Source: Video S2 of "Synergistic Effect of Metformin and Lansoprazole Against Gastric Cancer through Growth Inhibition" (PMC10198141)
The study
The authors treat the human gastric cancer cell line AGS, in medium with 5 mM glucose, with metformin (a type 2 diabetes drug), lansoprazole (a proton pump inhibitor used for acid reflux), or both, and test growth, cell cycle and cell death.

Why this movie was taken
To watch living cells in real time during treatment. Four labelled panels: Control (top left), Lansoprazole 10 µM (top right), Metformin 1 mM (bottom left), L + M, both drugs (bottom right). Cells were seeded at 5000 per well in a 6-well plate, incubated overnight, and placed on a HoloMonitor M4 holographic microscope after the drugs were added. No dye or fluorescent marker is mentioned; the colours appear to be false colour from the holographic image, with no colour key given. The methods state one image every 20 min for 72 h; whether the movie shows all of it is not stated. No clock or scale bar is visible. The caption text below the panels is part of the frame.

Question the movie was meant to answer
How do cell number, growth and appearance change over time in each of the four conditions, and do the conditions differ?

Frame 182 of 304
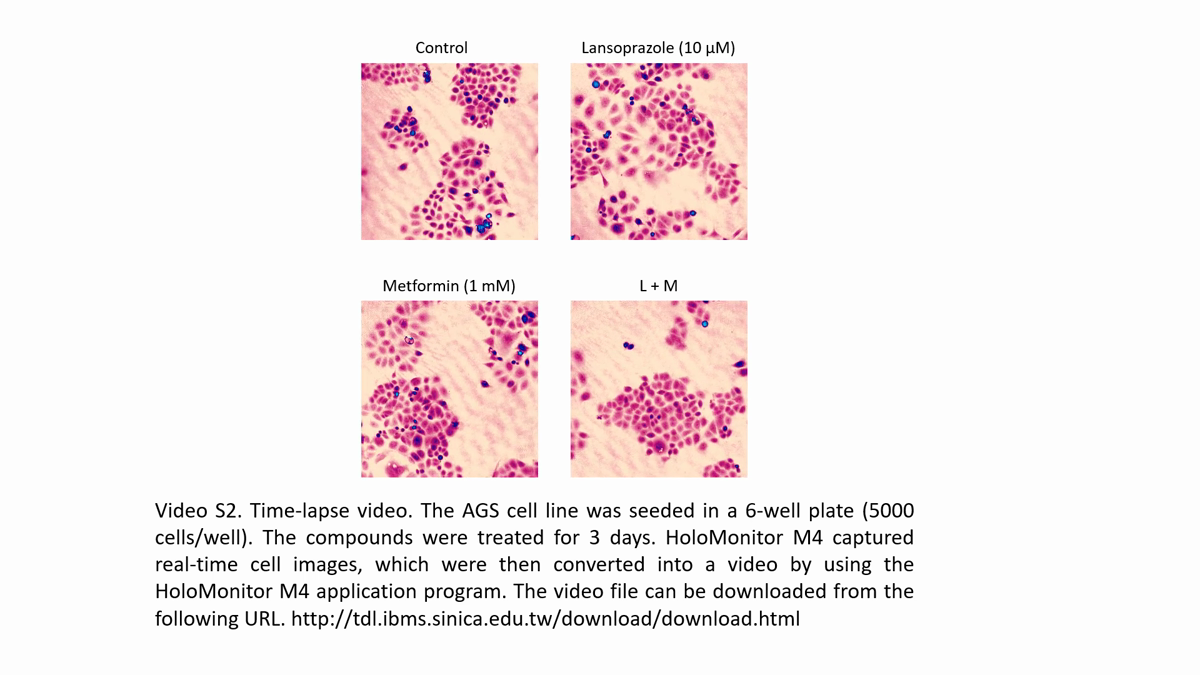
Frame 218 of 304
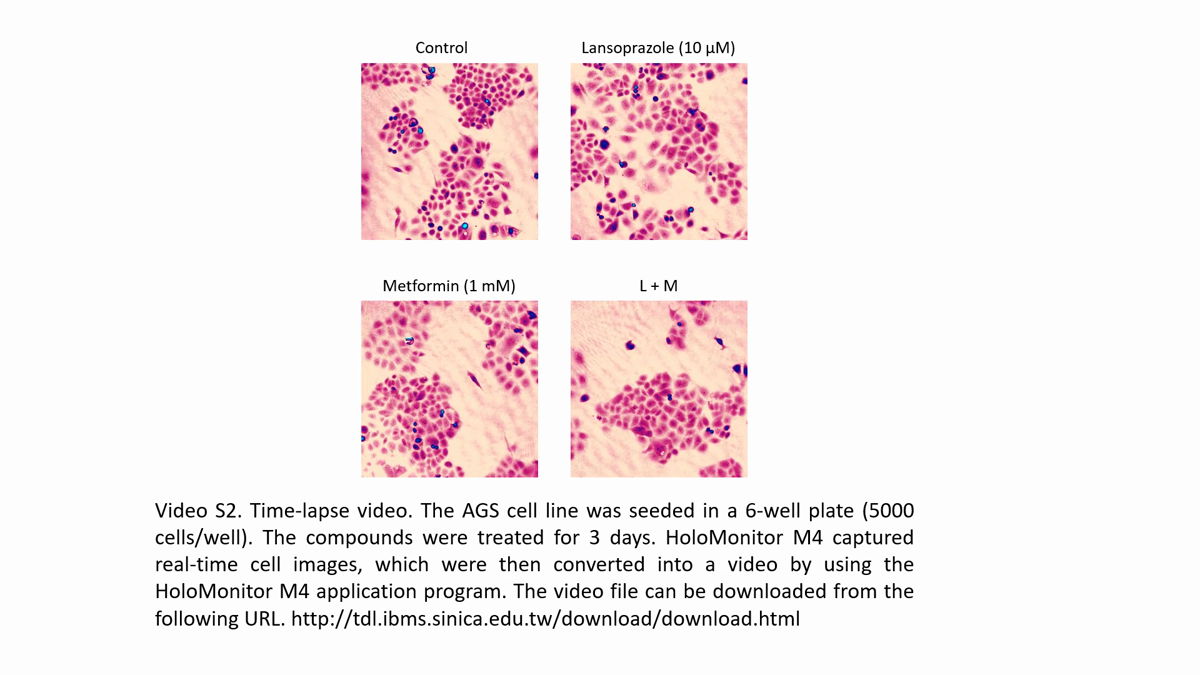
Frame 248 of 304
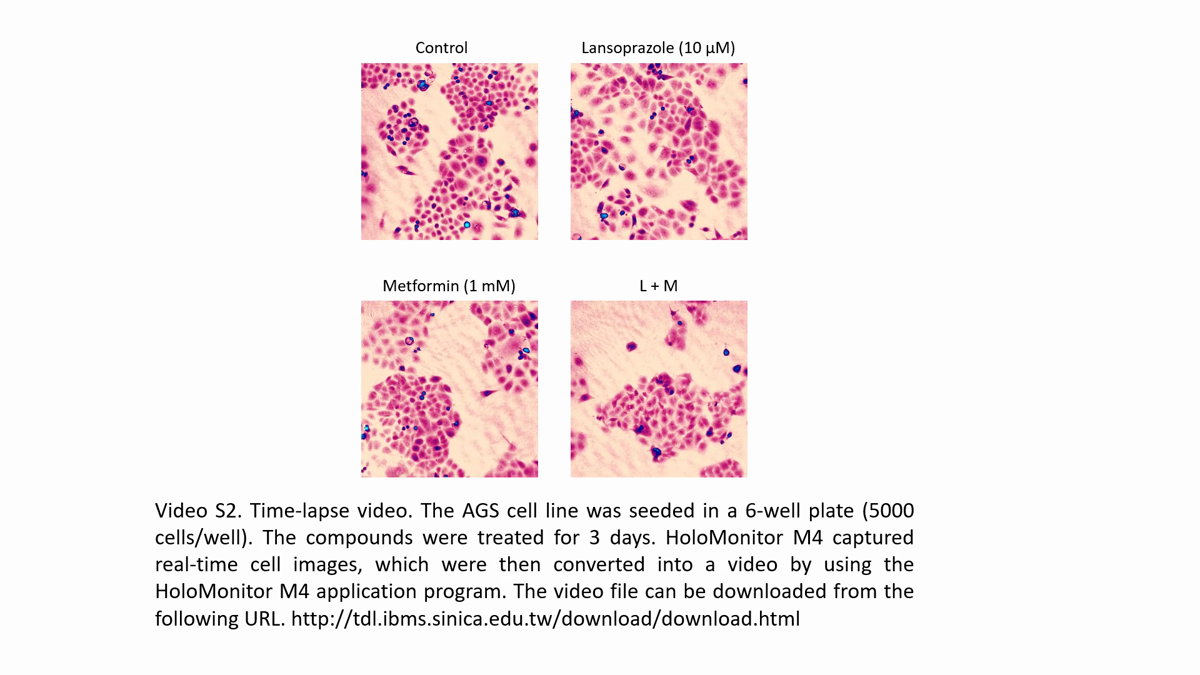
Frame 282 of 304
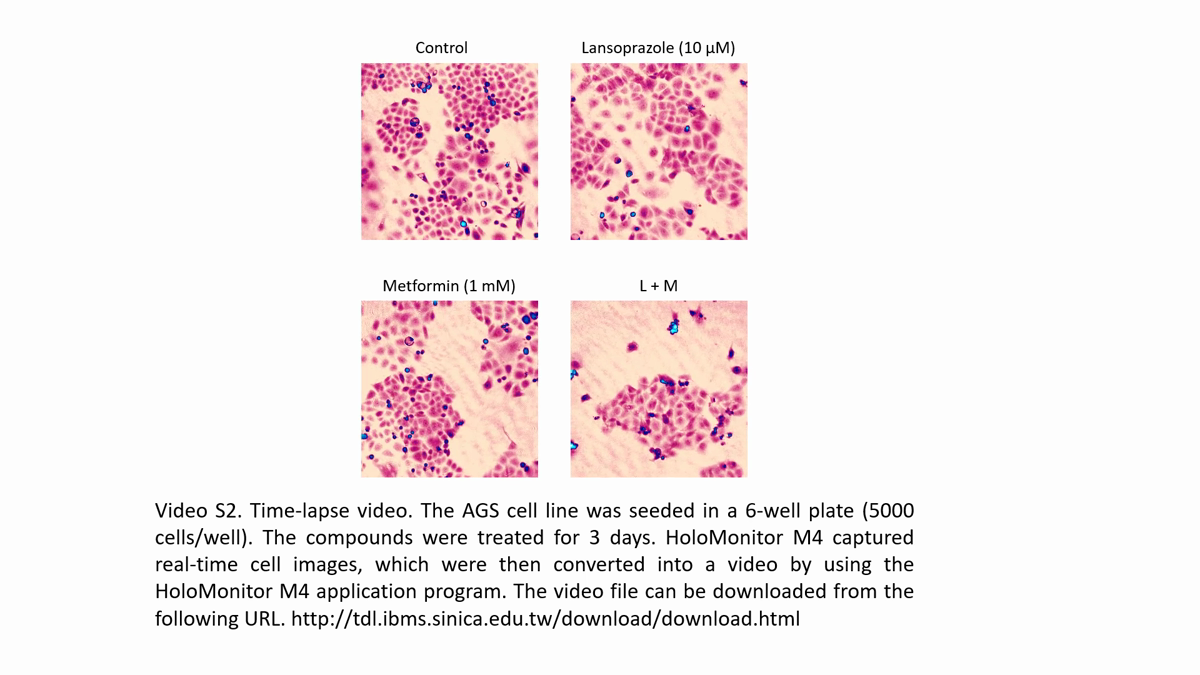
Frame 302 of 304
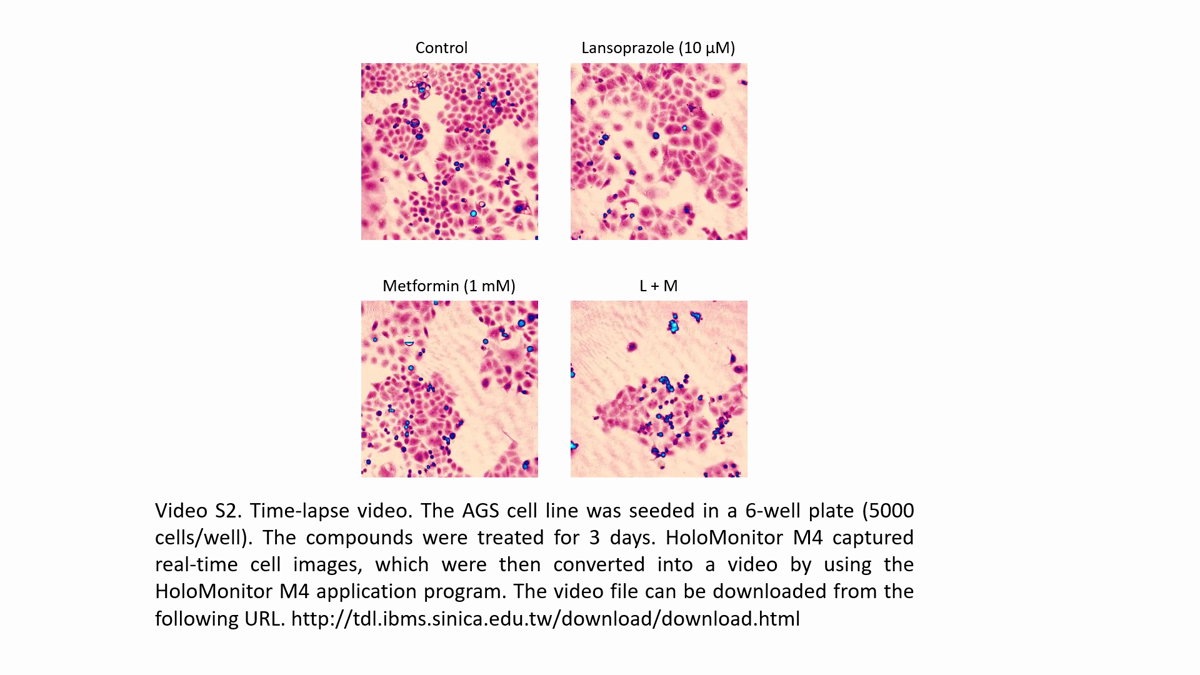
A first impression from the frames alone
Small outlying groups collapse as units, one after another, before the island core thins. Seen: under both drugs the little flat group above the main island draws in by frame 259 and is a bright irregular clump by frame 267. It never respreads. Left-border cells and an upper-right group are also collapsed clumps by the end. Through frame 282 most of the main island is still flat and joined. Known: well-mixed exhaustion of shared medium should not by itself order death by group. Inference: small groups may lack buffering from neighbours, or one dying cell may trigger those it touches. The near-simultaneous loss within a group is the unusual part, because independent deaths would be scattered. Pulling by one contracting cell could also peel off a weakly attached group. One field only.

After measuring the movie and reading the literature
Small cancer-cell groups shrivel into lumps under two drugs
In the one field filmed under metformin plus lansoprazole, four of five small side groups of stomach cancer cells shrivelled over hours into lumps that did not spread again, while three of five isolated cells or small isolated units were still there at the end.

What could not be tested comes first: the movie has no death marker, no lineage record and one field per drug, so it cannot show why these cells die. The one test of contact spread that worked came out against it.

Under both drugs the colonies grow for about two thirds of the movie and then shrink: covered area falls from 0.28 to 0.19 of the field, while control reaches 0.53. During that decline, four of five small outlying groups draw in and become dense lumps that never respread. The fifth, cut off by the edge, keeps 78% of its area. A detector for local collapse gave six hits in L+M, none in control and one in each single-drug panel, which by eye were ordinary rounding, division or movement. So the visible event is real and, in these single fields, belongs to the combination.

The first reader's description needs narrowing. The groups do not go as single units. In the best-resolved one, cells compact in place over about eight distinct images and only the last are swept in together. Half of the frames are repeats, which makes stills look abrupt. 'Outliers before core' is true on average, but foci in the island and along its edges precede or overlap the later groups.

The proposed causes fare poorly. If few neighbours meant less protection, isolated cells should go first, yet three of five isolated cells or tiny units last to the end. If dying cells triggered those they touch, each new death should lie near an earlier one. In the top group it does not: 8.8 against 8.9 pixels by chance, p=0.44, while a planted chain gave p=0.007. An earlier space-time test was also mostly at chance, though it missed most of the top-group collapse. Within-group timing is somewhat tighter than chance (p=0.03) but loses significance when either of two groups is left out.

The plain reading is delayed drug-induced death, probably the apoptosis the paper measures in bulk (28%), with dying cells retracting while still stuck to their neighbours. Shared ancestry could tighten timing: related cells are known to die at similar times under cisplatin, independently of distance (PMC6299096). Retraction of dying adherent cells is also known (PMC12528690).

The paper uses the movie only for slower growth; its other figures do not show this pattern, and its day-3 stills show intact islands. What remains new is one more example in one field. Many fields, with lineage tracking and a caspase reporter, would be needed to say more.

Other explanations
1. A dying cell triggers those it touches. For: three top-group cells go in adjacent order (f253, f257, f261); visible local foci in the island; weak clustering at 20 px/7 images (p=0.04-0.07). Against: adjacency in the top group is at chance with a working positive control (p=0.44 and 0.32); one cell stayed round about f207-f246 with no neighbour dying; short-range clustering at chance (p 0.3-0.8; a check, a test that misses most of the top-group collapse). Likelihood 0.07.
2. Small groups lack buffering from neighbours. For: outliers precede the island on average. Against: 3 of 5 isolated cells or units, with fewest neighbours, survive; one outlying group did not collapse, though it is cut by the edge. Likelihood 0.08.
3. Weak adhesion of the group, one contracting cell peeling off live neighbours. For: last cells drawn in within 1-2 images. Against: most top-group cells compact in place first. Likelihood 0.1 as sole cause.
4. Ferroptosis-like trigger wave. Published waves run about 5.5 um/min; here cells shrink over hours without order. Likelihood about 0.02.
5. Artefact. Repeated frames exaggerate abruptness, but L+M background stays at 0.030-0.037 and neighbouring panels do not show it. Likelihood 0.03.

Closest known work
Nearest, opened: PMC6299096 (passages). Under cisplatin, death times correlate in sisters (about 0.64) and cousins (0.38), not through proximity. Same: related cells die at similar times under drug. Differs: colon cancer, tracked lineages, another drug. Left as new: only the instance, lump-like loss of small AGS groups under this drug pair; ancestry was not tracked here.
PMC11639682 (passages): ferroptosis spreads as waves at about 5.5 um/min. Differs: no such order found here.
PMC12528690 (passages): adherent apoptotic cells round and retract, dependent on ROCK1. Same: retraction. Differs: single cells, not a group drawn together.
PMC5431940 (not opened; abstract): metformin plus 2-deoxyglucose detaches viable breast cancer cells. Differs in drug, line and viability.
PMC8590049 (not opened; abstract): apoptotic stress protects neighbours.
No paper on group-wise death with metformin plus a proton pump inhibitor appeared in checks.

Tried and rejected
- Adjacent order of death in the top group: against my earlier reading of the sheets; at chance, planted chain detected.
- Automatic onset plus space-time clustering: mostly at chance, but misses most of the top-group collapse, so it does not count for the groups.
- Hand-read onset permutation: p=0.03, fragile; read unblinded, groups chosen because they collapse.
- Group size and fate: too few units to decide. Unit outlines depend on one threshold, and several L+M units touch the border.
- Strict outside-before-inside order: rejected, overlaps with island foci.
- Real thickness units: rejected, no colour key.
- Single-drug detector hits as collapses: rejected after looking.

